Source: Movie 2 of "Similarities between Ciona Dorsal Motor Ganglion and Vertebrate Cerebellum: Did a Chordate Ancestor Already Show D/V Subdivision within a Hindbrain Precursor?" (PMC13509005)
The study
The authors examine the dorsal and ventral parts of the motor ganglion in larvae of the tunicate Ciona robusta, using the connectome, gene expression, development and activity, and compare them with the vertebrate hindbrain. The dorsal part consists of the ascending motor ganglion neurons (AMGs): six inhibitory, VGAT-positive cells around one excitatory cell.

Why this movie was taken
It is part of the recording of activity in the inhibitory AMGs. A larva electroporated at the one-cell stage with VGAT > jGCaMP6f expresses the calcium sensor (green, brighter when calcium rises) in VGAT-positive neurons, which also occur outside the AMG group. It was mounted under a coverslip at 24-26 h post fertilization and filmed by fluorescence microscopy (20x lens, 18°C); no stimulus is described. Single panel, anterior to the right; a white arrow labels the AMG. 47 s recorded at 8.7 frames/s, played at 5x speed. No scale bar or clock.

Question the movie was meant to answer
Does calcium in the inhibitory AMG neurons change over time, and if so, where and with what timing?

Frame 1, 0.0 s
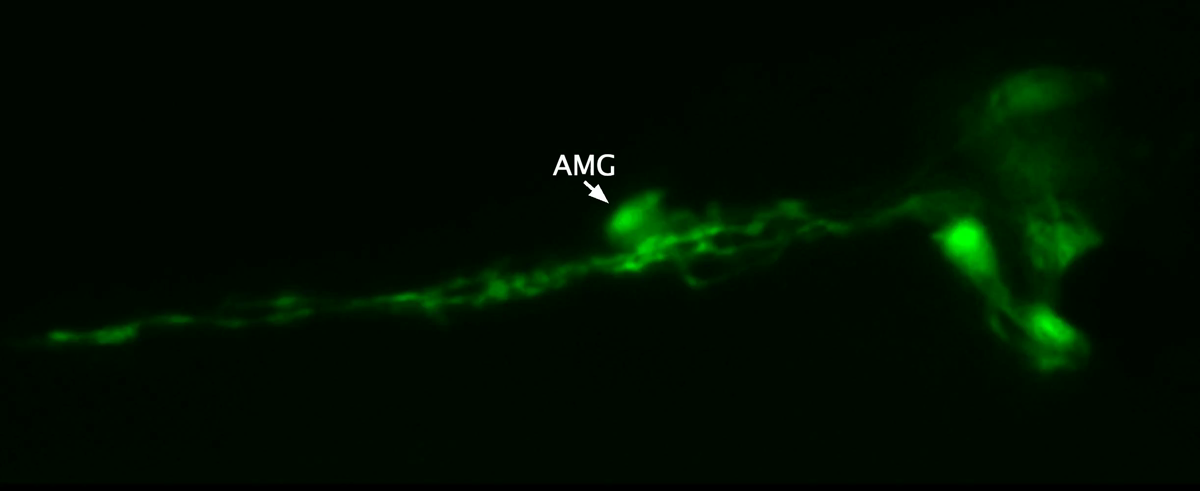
The VGAT-positive neurons seen here are part of the Ciona larva's inhibitory circuitry, and VGAT loads their transmitter (GABA or glycine) into synaptic vesicles. The labelled AMG soma sits dorsally on the motor ganglion, just above a bundle of neurites. Anteriorly, several VGAT-positive cells lie in the brain region, and at least one sends a process back toward the ganglion; posteriorly, thin, beaded neurites continue toward the tail. From the connectome, AMGs receive input from peripheral sensory neurons and contact other motor ganglion and brain neurons, so the inhibitory ones can restrain or shape the drive to swimming.

When a neuron depolarizes, voltage-gated channels admit calcium, which brightens jGCaMP6f. The recording asks whether the AMGs do this without an applied stimulus, and whether other VGAT cells share their timing.

For now, the AMG soma is clearly fluorescent, with a bright core and dimmer material beside it, possibly a second AMG cell. The neuropil beneath and two brain-region somata are also bright. A single frame cannot show whether the AMG is at rest or active, because brightness also depends on how much sensor each cell carries. Electroporation is typically mosaic, so some of the six inhibitory AMGs may be unlabelled.

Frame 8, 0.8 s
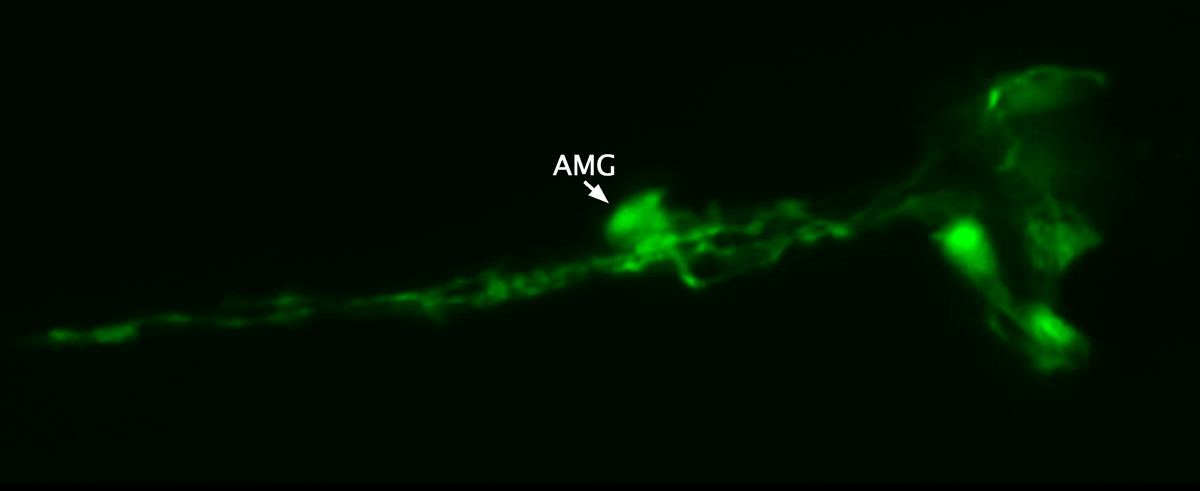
Calcium rises within about half a second in a subset of the VGAT-positive cells, without any stimulus described. After a quiet first 0.2 s, the looping neurite below the AMG, the anterior neurites and a process on the dorsal brain-region structure are brighter by 0.5 s. The dimmer part of the AMG soma fills in more gradually through 0.8 s. Thin processes probably report first because their high surface-to-volume ratio lets entering calcium raise the concentration sooner.

The bright AMG core changes much less than the material beside it, which strengthens the idea of two overlapping cells, one now active. The two brightest brain-region somata and the tailward neurites hold steady, arguing against an illumination or focus change.

A faint fibre now links the anterior tract to the dorsal brain structure. This could be one neuron's process carrying activity between regions, or separate neurons sharing a drive; at this frame rate, the direction of spread is unresolved.

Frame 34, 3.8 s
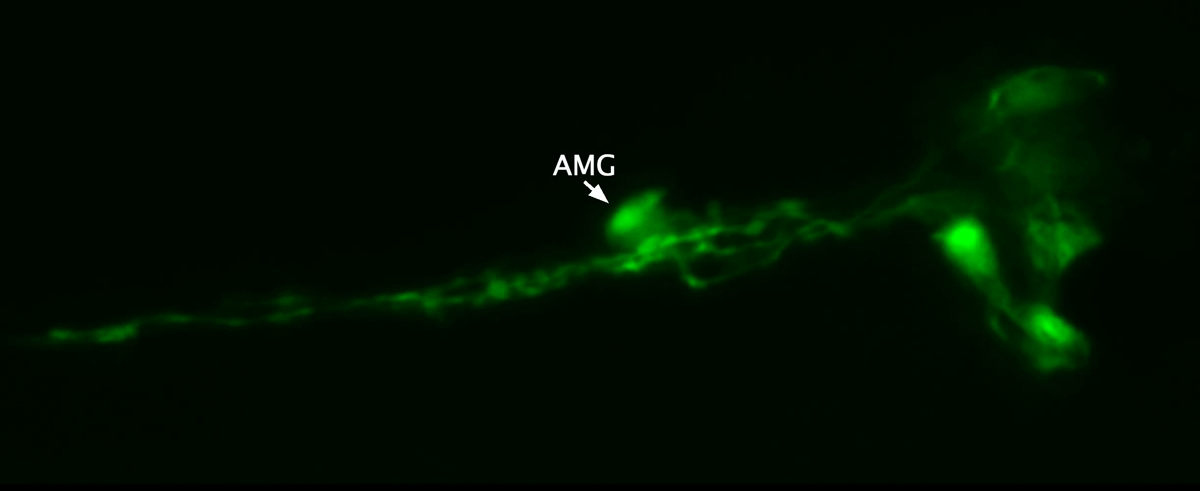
The AMG fires again before its first calcium rise has cleared, then falls back toward baseline. Calcium dips near 1.0 s and climbs once more to about 1.3 s in the dimmer soma, the loop, the anterior tract and the processes at the dorsal brain structure. This is about 0.8 s after the first rise began, so the opening activity is a cluster of firings.

A much smaller shared step near 2.8 s interrupts the decline and is probably a single spike or very short burst. From there calcium sinks to 3.8 s, leaving the bright core of the soma distinct again.

The decay probably reflects calcium pumped out of the cytosol or into internal stores, plus slow release by the sensor at 18°C. By 3.8 s the dimmer soma keeps about a seventh of its peak rise, while the loop and the brain processes keep about a third. Thin processes therefore do not clear sooner here; they may have filled more strongly, or the sensor may be nearer saturation in them.

Soma and brain processes share both rises and the fall, which strengthens the case for one cell or a coupled circuit. The two bright brain-region somata remain nearly steady, so bleaching or illumination cannot explain the local changes.

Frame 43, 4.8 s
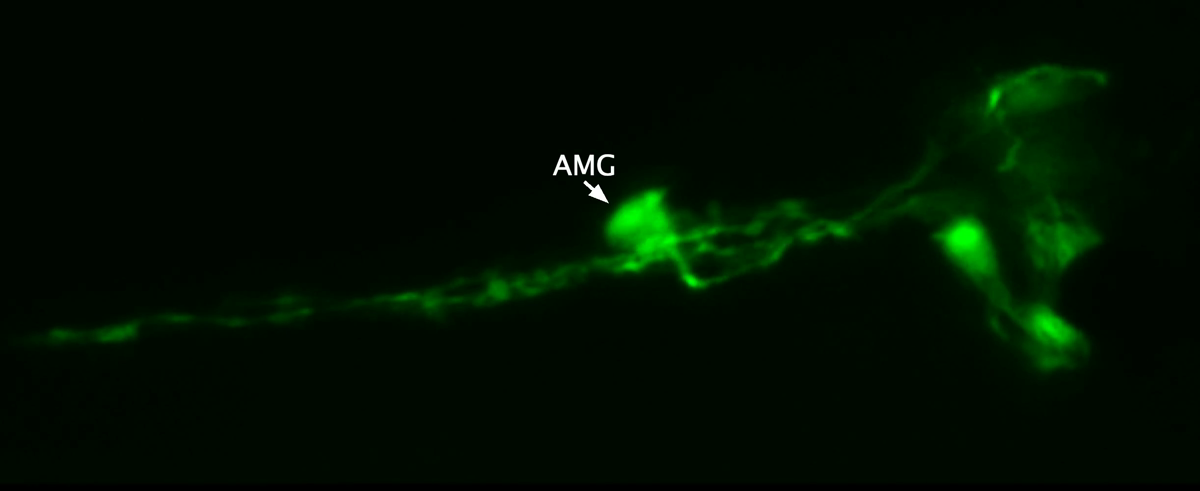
The same part of the circuit fires strongly again, with no stimulus described, about 4 s after the first transient began and 1.7 s after the small step near 2.8 s. Calcium starts to climb near 4.5 s in the dimmer AMG soma, the looping neurite, the anterior tract and the processes at the dorsal brain structure. It rises in successive steps to 4.8 s, where the soma and loop make their largest jump. A climb spread over about 0.4 s probably reflects a train of spikes, each adding calcium; calcium diffusing from the soma would be far too slow to reach the brain.

The active neurite visibly joins the base of the soma and runs anteriorly, which favours one AMG neuron with an ascending axon reaching the brain, though coupled cells remain possible. The spot at the dorsal brain structure has reached about two thirds of its rise when soma and loop have reached only a third, as in the first transient. Small terminals may fill faster or saturate the sensor sooner; this lead need not mean that firing starts in the brain.

The tailward neurites and the two bright brain-region somata again stay level, so this activity is not shared by all VGAT-positive cells.

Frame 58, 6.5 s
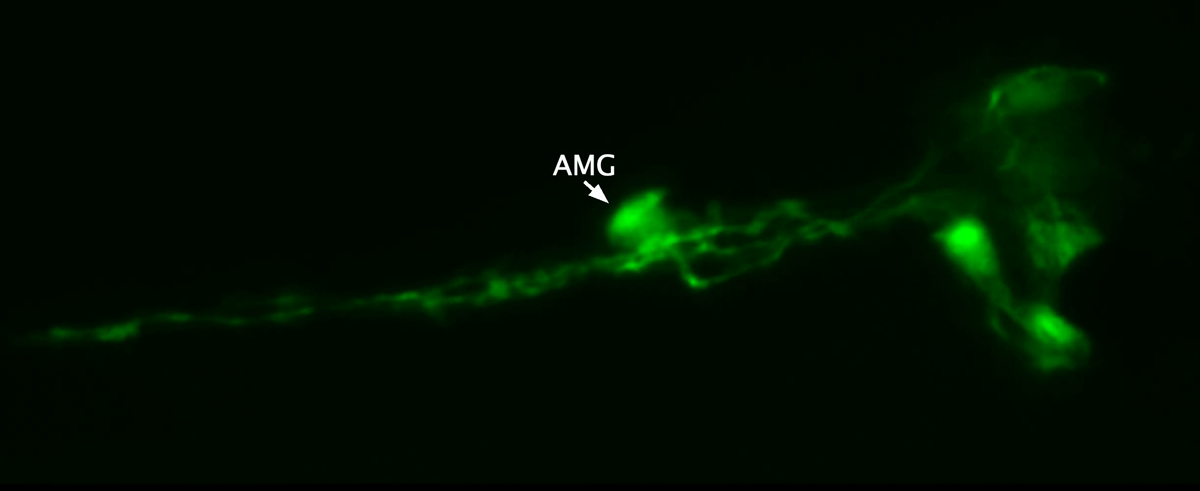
The AMG's second large transient peaks near 4.9 s and decays, but a small new rise near 5.6 s shows that the cell has not fallen silent. The dimmer soma, loop and brain processes all step up together there before sinking again, so one more spike or short burst probably followed the train after about 0.8 s.

By 6.5 s the dimmer soma keeps about a third of its extra signal, the loop somewhat more and the arrival spot at the dorsal brain structure about a quarter. Clearance is therefore broadly similar along the cell, without a clear rule that thin processes empty first. The bright core of the soma falls least, so it either holds calcium longer or belongs to something else, such as a second cell lying over the active one.

Another shared rise and fall makes chance coincidence less likely, but still cannot separate one ascending cell from coupled cells. If calcium entry triggers transmitter release here, the AMG would deliver inhibition in a series of brief pulses; release itself is not visible. The tailward neurites and the two bright brain-region somata show no matching steps.

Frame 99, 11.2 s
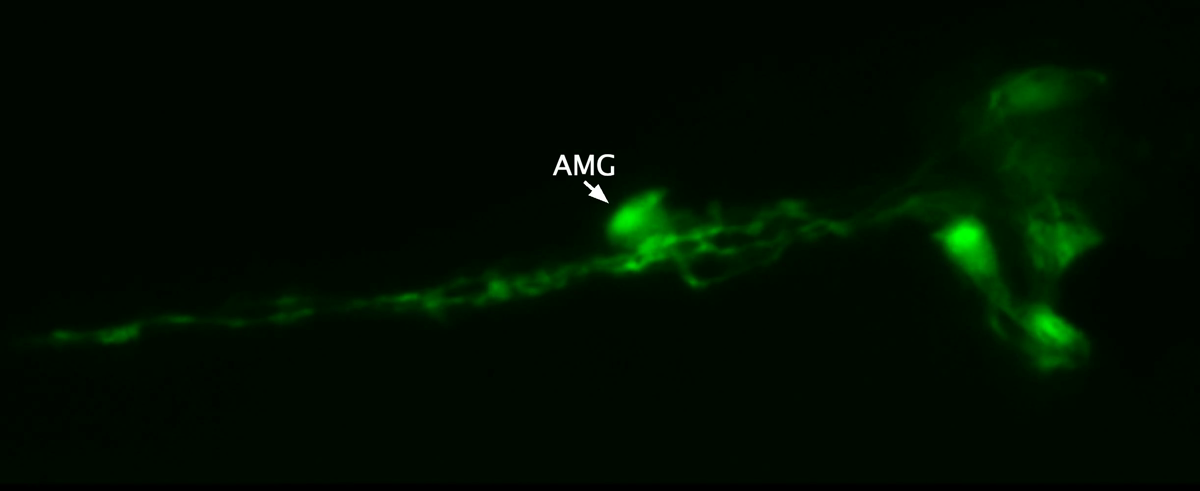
The AMG fires once more near 6.8 s, about 1.2 s after the previous small rise, and then stays quiet for roughly 4 s. The dimmer soma, loop, anterior tract and brain processes step up together at 6.8 s and decay smoothly afterward. From the first rise, the firings have come 0.8 to 1.7 s apart, and this is the last of that cluster. Calcium has fallen far enough by 10 s that a new burst of similar size would have been obvious.

Near 11.0 s a very small shared rise appears in the soma, loop and arrival spot, probably a single spike.

The cluster came at the start of the recording. The excitation light is itself a visual stimulus for a larva with photoreceptors, and in the connectome AMGs connect with brain neurons that receive photoreceptor input (PMC6499539), so a response to the light coming on is possible; the movie has no earlier baseline to test it. Fading input or adaptation would look the same.

The two bright brain-region somata lose only about 4% over the interval, a slow fade that bleaching could cause, while the loop loses nearly half its signal, so calcium clearance explains most of the fall.

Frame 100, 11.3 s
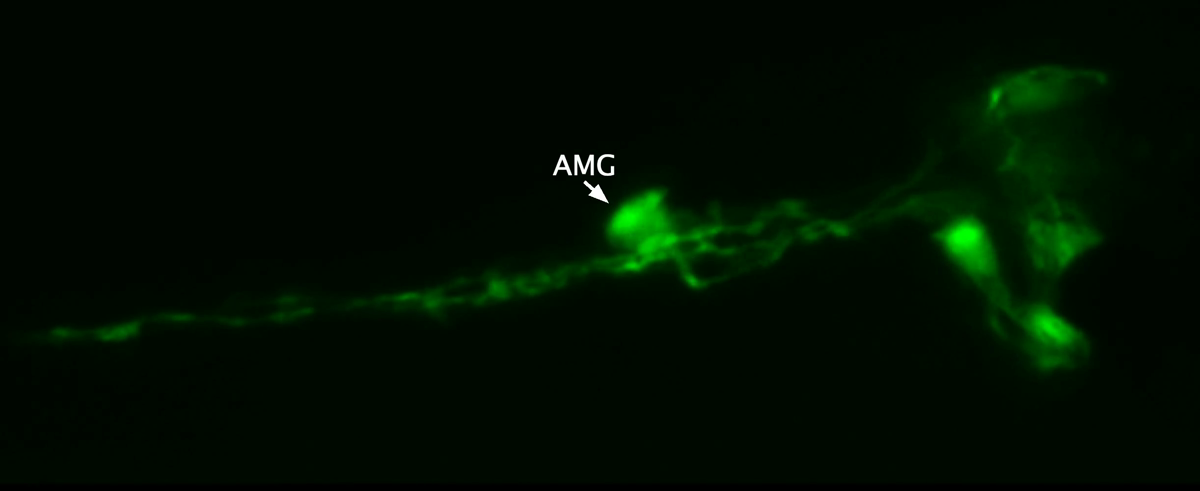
The AMG fires clearly again, about 4.5 s after its previous burst, so the quiet spell ends and the intervals are irregular. From one frame to the next, about 0.1 s, calcium rises in the dimmer AMG soma, the looping neurite and its anterior continuation, the fibre toward the dorsal brain structure, and the processes there. The gain is large for a single frame: about 40% in the loop and 60% at the spot where the fibre arrives.

With soma and distant processes brightening inside a single frame, an electrical signal must be spreading through the cell or a tightly coupled group. The frame rate still hides where it starts. Every firing so far has recruited this same set, which favours a fixed pathway, most simply one ascending AMG neuron.

The quiet gap probably reflects variable input or slow recovery of excitability; these frames cannot separate the two. The AMG's bright core changes less, and the two bright brain-region somata and tailward neurites show no comparable rise.

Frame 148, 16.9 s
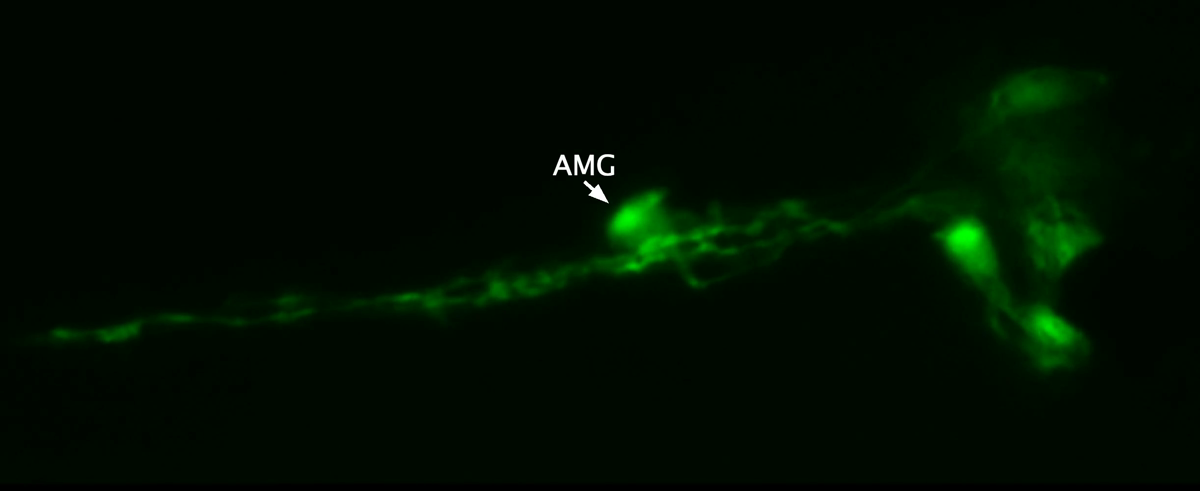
The AMG's burst decays for less than 2 s before the cell fires again at 13.1 s. Calcium jumps within one frame in the dimmer soma, looping neurite, anterior tract, fibre and dorsal brain processes, while the two bright brain-region somata stay level. The interval is about 1.7 s, similar to the spacing within the opening cluster. The AMG can thus fire again before its calcium has cleared. The second jump is somewhat smaller than the first of this pair, perhaps because fewer spikes were fired or because calcium channels had not fully recovered.

After 13.1 s the signal sinks without another rise. By 16.9 s the loop and dorsal brain processes are close to their resting level, and the dimmer soma is nearly as low as before the pair. The bright core of the AMG remains well above where it began the recording, so it holds its extra signal much longer than the rest of the cell does.

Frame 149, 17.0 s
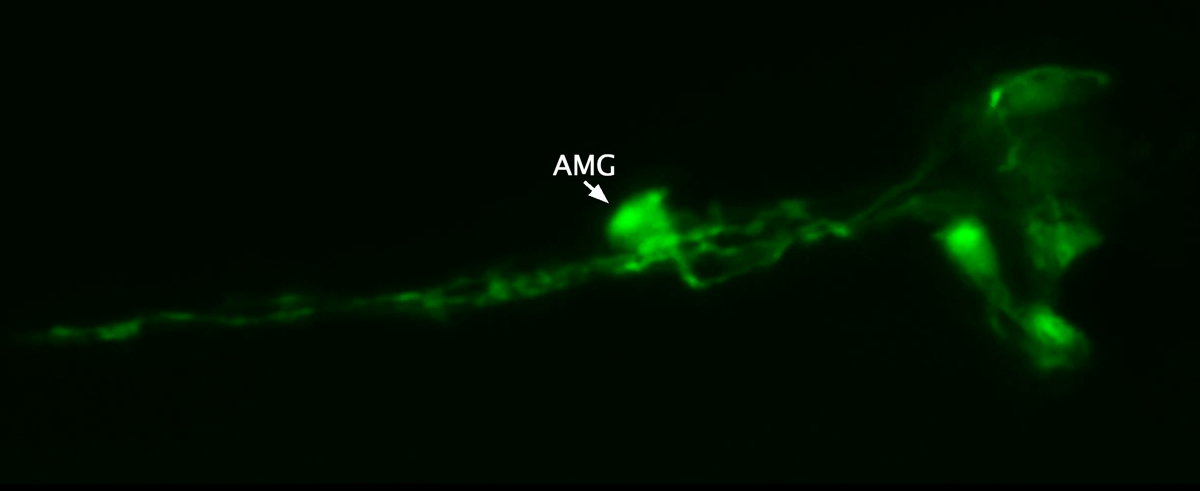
The AMG fires again, about 3.9 s after the burst at 13.1 s, so activity continues at uneven intervals without a described stimulus. Within about 0.1 s, calcium rises in the dimmer AMG soma, the neurite leaving its base, the loop and its anterior continuation, and the fibre reaching the dorsal brain structure. There, a spot where the fibre arrives, the structure's dorsal rim and a short descending branch all light up together. This is the largest single-frame rise so far: the arrival spot more than doubles and the loop gains about 80%, so several spikes may have fallen within one frame.

The rise is selective even among intermingled processes: the loop brightens strongly while the upper strand beside it gains only about 4%. This favours one AMG neuron firing over its neighbours being recruited together, and also argues against a focus shift. The brain processes may be that neuron's terminal branches, though a coupled brain cell remains possible.

The two bright brain-region somata and tailward neurites stay nearly level.

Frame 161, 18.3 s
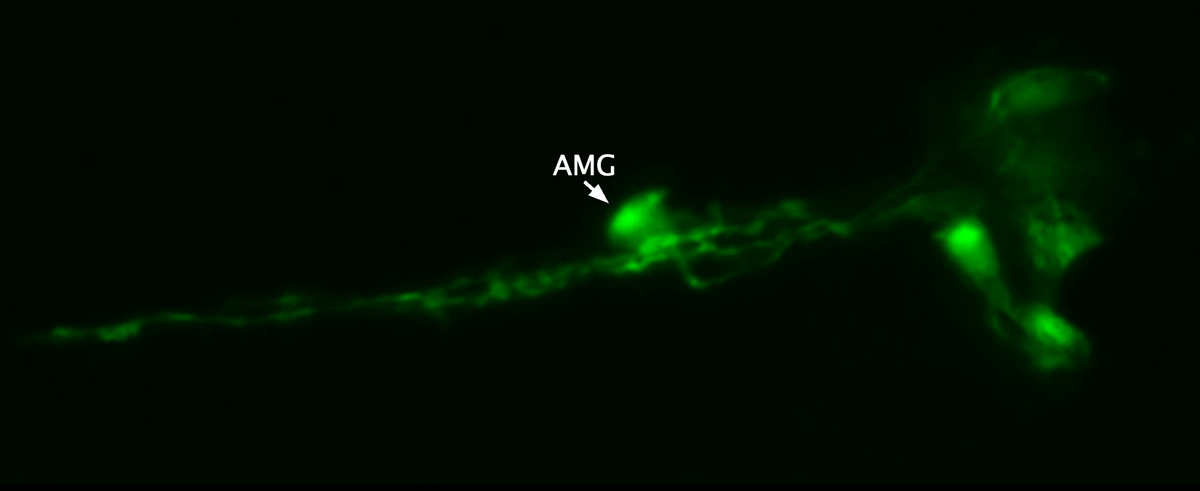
The AMG's burst was brief: its calcium is already being cleared, with no second firing by 18.3 s. The decline begins in the next frame, is steepest over the first 0.4 s, by which time about half of the rise is gone, and then slows. A drop this early probably means that calcium entry stopped almost at once. jGCaMP6f itself takes some tenths of a second to dim, so the underlying calcium may have fallen even faster.

The dimmer AMG soma, the loop, the fibre and the spot where it meets the dorsal brain structure fall nearly in parallel, each keeping about a fifth to a quarter of its rise at 18.3 s. So clearance is similar in the soma and in processes far from it, perhaps because the responding soma is itself small or because the sensor's own kinetics set the pace. Only the bright core of the soma falls more slowly. If the brain processes are the AMG's terminals, any calcium-driven transmitter release there would be similarly short.

The two bright brain-region somata and the tailward neurites stay nearly level.

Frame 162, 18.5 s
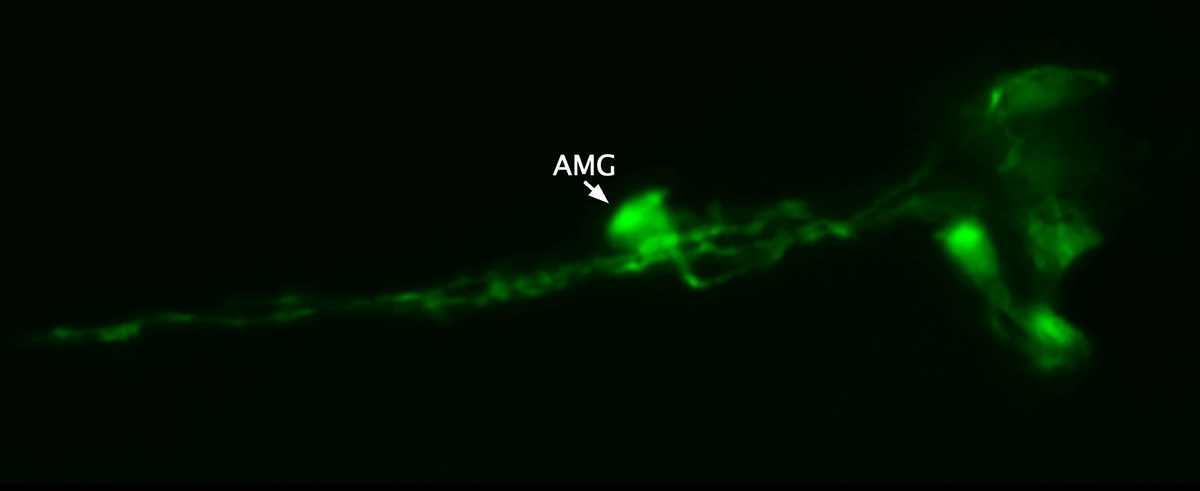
The AMG fires again only about 1.5 s after the burst at 17.0 s. Calcium jumps within one frame, about 0.1 s, in the dimmer AMG soma, the neurite leaving its base and the loop. It also rises in the anterior continuation, the fibre to the dorsal brain structure, and the arrival spot and descending branch there. The upper strand beside the loop again barely changes, so the same selective pathway is recruited.

This close pair repeats the one at 11.3 and 13.1 s, and its second member is again the smaller. With the opening cluster, whose firings were 0.8 to 1.7 s apart, the AMG seems to fire in short groups separated by pauses of about 4 s, though the examples are few. An excitable state or excitatory input that outlasts the first burst could produce this, and these frames cannot tell which. Because the soma still held extra calcium, the new entry probably adds to the remainder.

The two bright brain-region somata and tailward neurites stay level.

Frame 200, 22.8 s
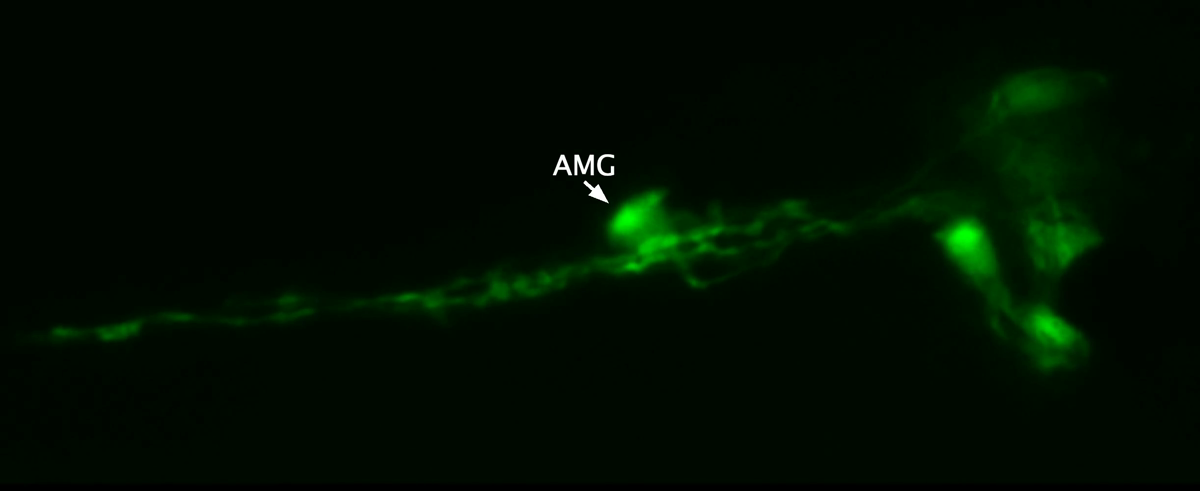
The AMG falls silent after its closely spaced pair of bursts, and its calcium is cleared for more than 4 s with no visible new entry. This silence already slightly exceeds the roughly 3.9 s gap after the earlier pair at 11.3 and 13.1 s. That fits the idea of grouped firing followed by a pause, although two pairs still cannot establish a pattern. The pause could come from a slow after-hyperpolarization, perhaps through calcium-activated potassium channels, or simply from a lack of excitatory input.

Calcium falls most steeply in the first 0.7 s, and at a similar rate in the dimmer soma, the loop and the processes at the dorsal brain structure. All then decline slowly to 22.8 s, close to their levels before the pair. The second burst has therefore not pushed the responding cell into a lasting high-calcium state, although the bright core of the soma remains raised.

The two bright brain-region somata keep fading slowly, without steps.

